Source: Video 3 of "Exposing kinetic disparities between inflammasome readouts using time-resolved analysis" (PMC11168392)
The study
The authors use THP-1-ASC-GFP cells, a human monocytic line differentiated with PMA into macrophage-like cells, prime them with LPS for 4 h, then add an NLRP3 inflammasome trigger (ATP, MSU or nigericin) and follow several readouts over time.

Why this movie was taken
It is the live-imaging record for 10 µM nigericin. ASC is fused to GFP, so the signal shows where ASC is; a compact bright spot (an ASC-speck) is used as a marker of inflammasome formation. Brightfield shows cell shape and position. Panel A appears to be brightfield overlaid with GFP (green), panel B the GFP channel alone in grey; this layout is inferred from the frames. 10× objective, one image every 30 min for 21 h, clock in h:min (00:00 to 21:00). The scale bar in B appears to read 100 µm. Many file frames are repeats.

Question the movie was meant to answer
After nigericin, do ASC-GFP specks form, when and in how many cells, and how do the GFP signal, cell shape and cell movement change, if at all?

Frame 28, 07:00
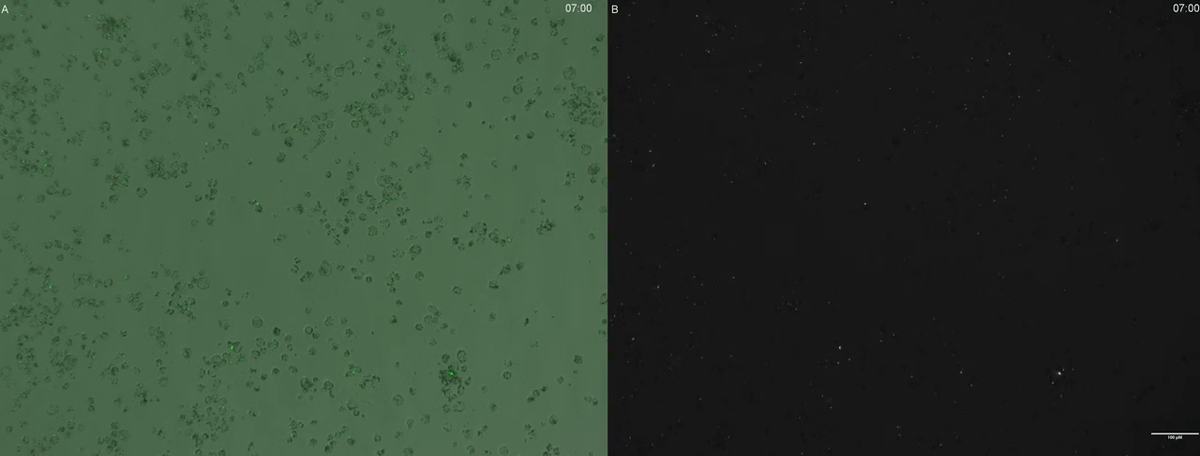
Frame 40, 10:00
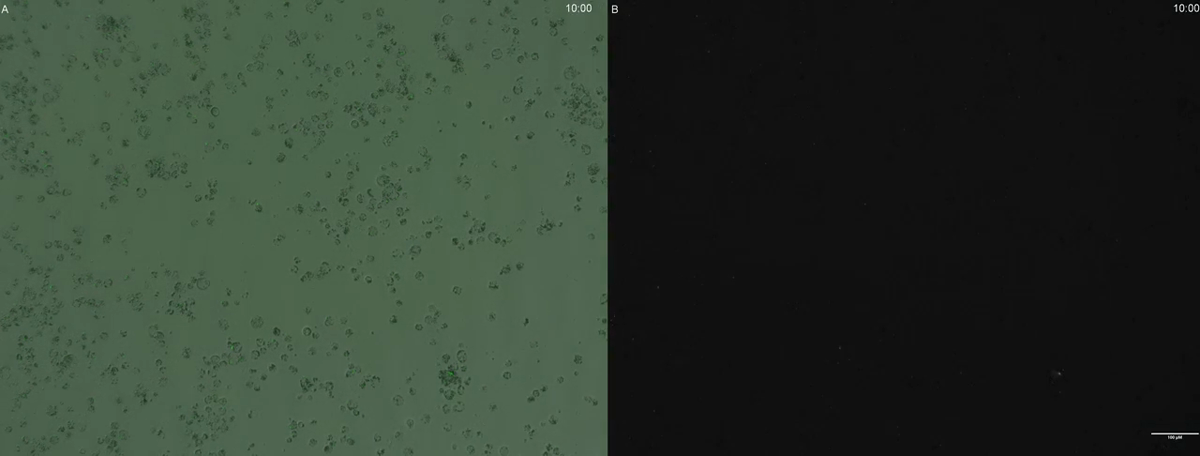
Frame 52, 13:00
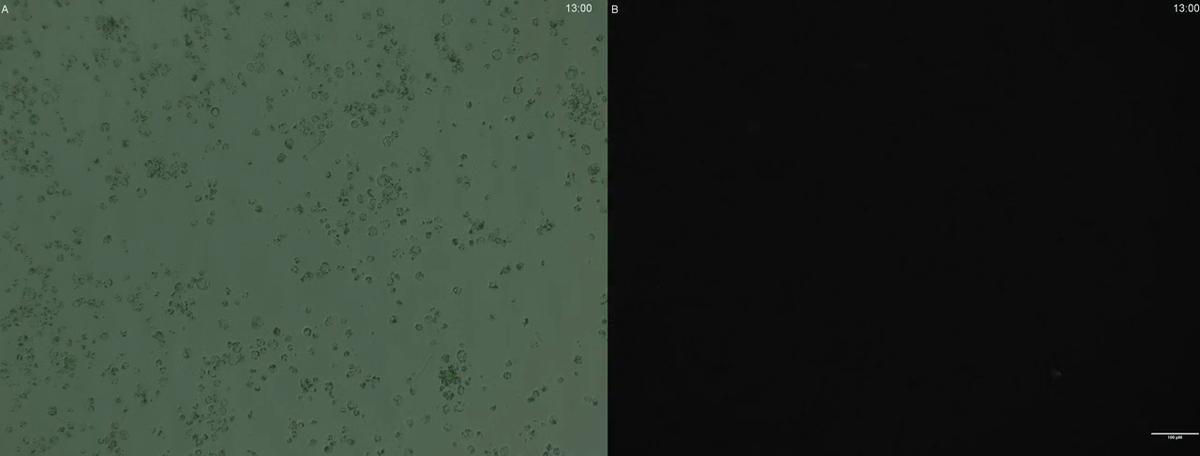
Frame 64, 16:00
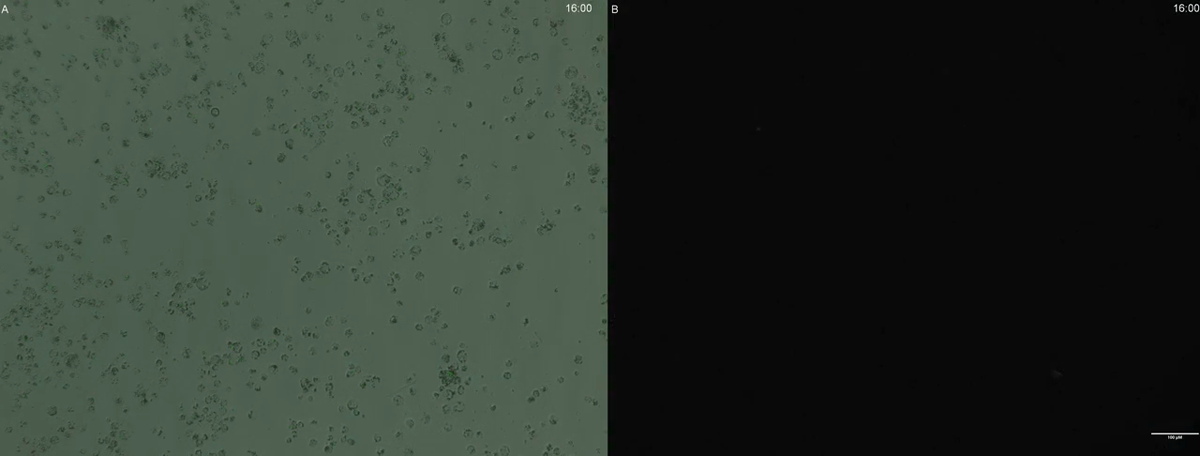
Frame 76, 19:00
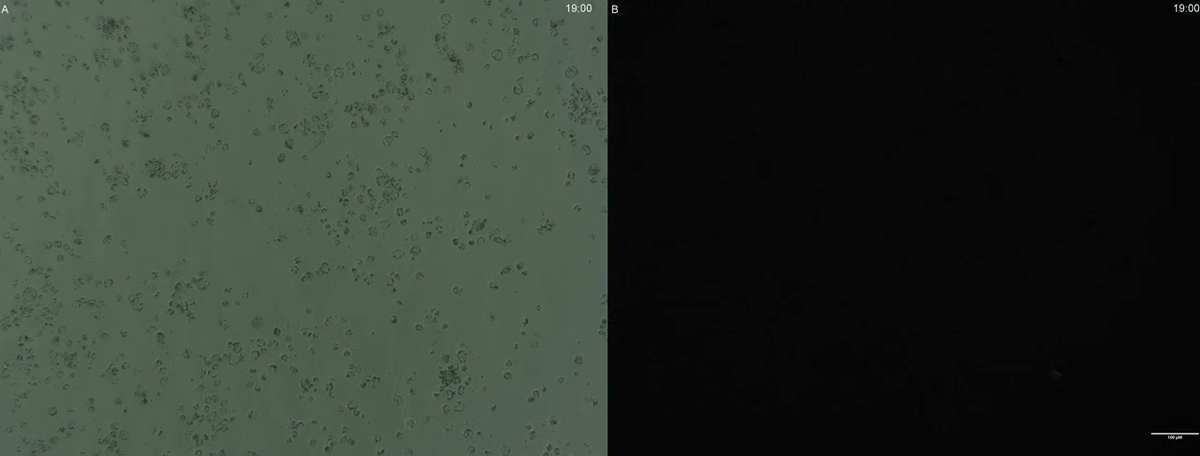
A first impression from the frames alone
Apparent meal, nine-hour survival, then a late ASC speck with collapse. Seen: a pale, GFP-dim cell and a granular neighbour come together at about 05:30 and one larger cell remains by 07:00. The cell widens, regains diffuse ASC-GFP, and at 15:00 the glow is replaced by one sharp point while the body becomes a dark crescent. Known: extracellular or engulfed ASC specks can seed a recipient's ASC. Inference: this may be delayed secondary inflammasome activation in a phagocyte, through slow lysosomal damage by the meal or a seed too dim to see. Lingering nigericin or starvation stress is equally possible, since the remnant showed no visible speck and this is one cell.

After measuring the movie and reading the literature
One survivor merges with debris, then specks late
After nigericin had stopped most cells, one surviving macrophage-like cell merged, or overlapped, with a dead neighbour, slowly regained faint fluorescent ASC protein, and at 15 h gathered it into one bright point and collapsed; this is a single cell, and nothing in the movie shows that the dead neighbour was the cause.

The test that would link the meal to the speck did not support the link. Among about 18 round, shape-changing survivors, one formed a visible late speck: 1 of about 11-12 touching remnants and 0 of about 6 isolated (by eye). These numbers cannot separate cause from coincidence.

What is seen is one cell. Nigericin produces specks within the first hours, and most bodies then become granular and still. A pale, ASC-GFP-poor cell touches a granular remnant at 05:30, and by 07:00 one ring-like body remains. Overlap is still possible. From about 12 h the body glows faintly: 462 units against 4 +/- 55 at 378 other positions, in a compressed video where this is only 1-6 grey levels. At 15:00 the glow is replaced by a three-pixel point, +71 where the previous peak was +6, and the body collapses into a dark crescent in the same image. The point lasts over two hours. It is one of only two new spots after 5.0 h and the only strong one. The simplest reading is that the cell's own ASC condensed as it died; caspase activity was not measured.

Several results weigh against the meal. Most remnant-touching survivors showed no late speck, and one at x 68, y 362 merged with or covered remnants that carried specks. In the ATP movie, 11 sites convert from diffuse to point between 7 and 19 h, at least 2 of 11 without a touching remnant just before. Carrying that rate to about 18 nigericin survivors predicts about 0.8 late specks, so one is ordinary. Other results weigh against my own reading. Most ATP events were near cells or debris, several nigericin survivors broke up late with no visible speck, and dim survivors may have specked unseen.

I favour chance late activation of a survivor (about 60%). Activation by the meal remains possible (about 20%; the strict speck-free-corpse version 15%), because engulfed specks can seed ASC and pyroptotic corpses are readily eaten.

All source figures were opened. They average over wells, sit near zero for nigericin specks after about 12 h, and do not show this history. The nearest paper, PMC13139490, tracks specks in the same image set and places nigericin specks almost exclusively within three hours. What is left as new is one exceptional cell. Scoring speck timing with and without engulfment across all twelve fields and replicates, blinded, would decide.

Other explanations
1. Meal-driven activation (lysosomal damage, or an unseen ASC seed), about 20%. For: remnant contact came first; uptake of specks can nucleate recipient ASC (PMC9174887); pyroptotic cells are efficiently engulfed (PMC6796833). Against: about 9 h lag; no visible speck in the remnant; contact without late speck in about 10-11 of 11-12 others; at least 2 of 11 ATP late specks without a touching remnant; N = 1.
2. Reporter-limited detection: an earlier event was invisible until ASC-GFP returned, about 10%. For: the cell was GFP-dim. Against: the body collapses in the frame in which the point appears.
3. Debris or floating spot landing, or a codec artefact, about 5%. Against: persists over 2.5 h, with glow loss and collapse in the same image.
4. Glow is autofluorescence or background decline, about 5%. For: only 1-6 grey levels. Against: 462 versus 4 +/- 55 at random positions.
Separate question: overlap instead of engulfment, about 35%; it would remove the meal but not the late speck.

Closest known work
Nearest: PMC13139490 (opened), which tracks individual specks in the same image set and reports nigericin specks "almost exclusively" within three hours and continuous formation with ATP and MSU. Same: data, cells, speck timing. Left as new: one individual history, a survivor with remnant contact, returning glow, point at 15 h and collapse; the passages read do not describe this.
PMC9174887 (opened): engulfed ASC specks nucleate soluble ASC in recipients. Differs: specks as input; here the remnant had none visible.
PMC8410019 (opened): Arf6-dependent macrophage uptake of ASC specks with IL-1beta. Differs: purified specks, no late single-cell history.
PMC6796833 (opened): live cells engulf pyroptotic cells. Differs: no later speck in the part read.
PMC4116676 (Franklin 2014): tried, not available.
PMC9681818: opening only; efferocytosis and NLRP3 in tumours.

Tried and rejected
Drift, repeated frames and panel offset do not explain it. Background decline alone was rejected. Area tracking failed and is not used. My first report used about six survivors; the wider montage gives about 18, so I replaced it. Its 13 ATP detections are 11 sites. The loose late-spot counts in mmc1 and mmc2 (202 and 114) include moving cell bodies and are not used as speck counts. The change score does not single out this cell: it ranks 42nd of 340 sites, so lower-ranked survivors may be missed and the list contains moving debris. Survivor and contact calls were by eye, unblinded. A reporter-regulation search found nothing usable.

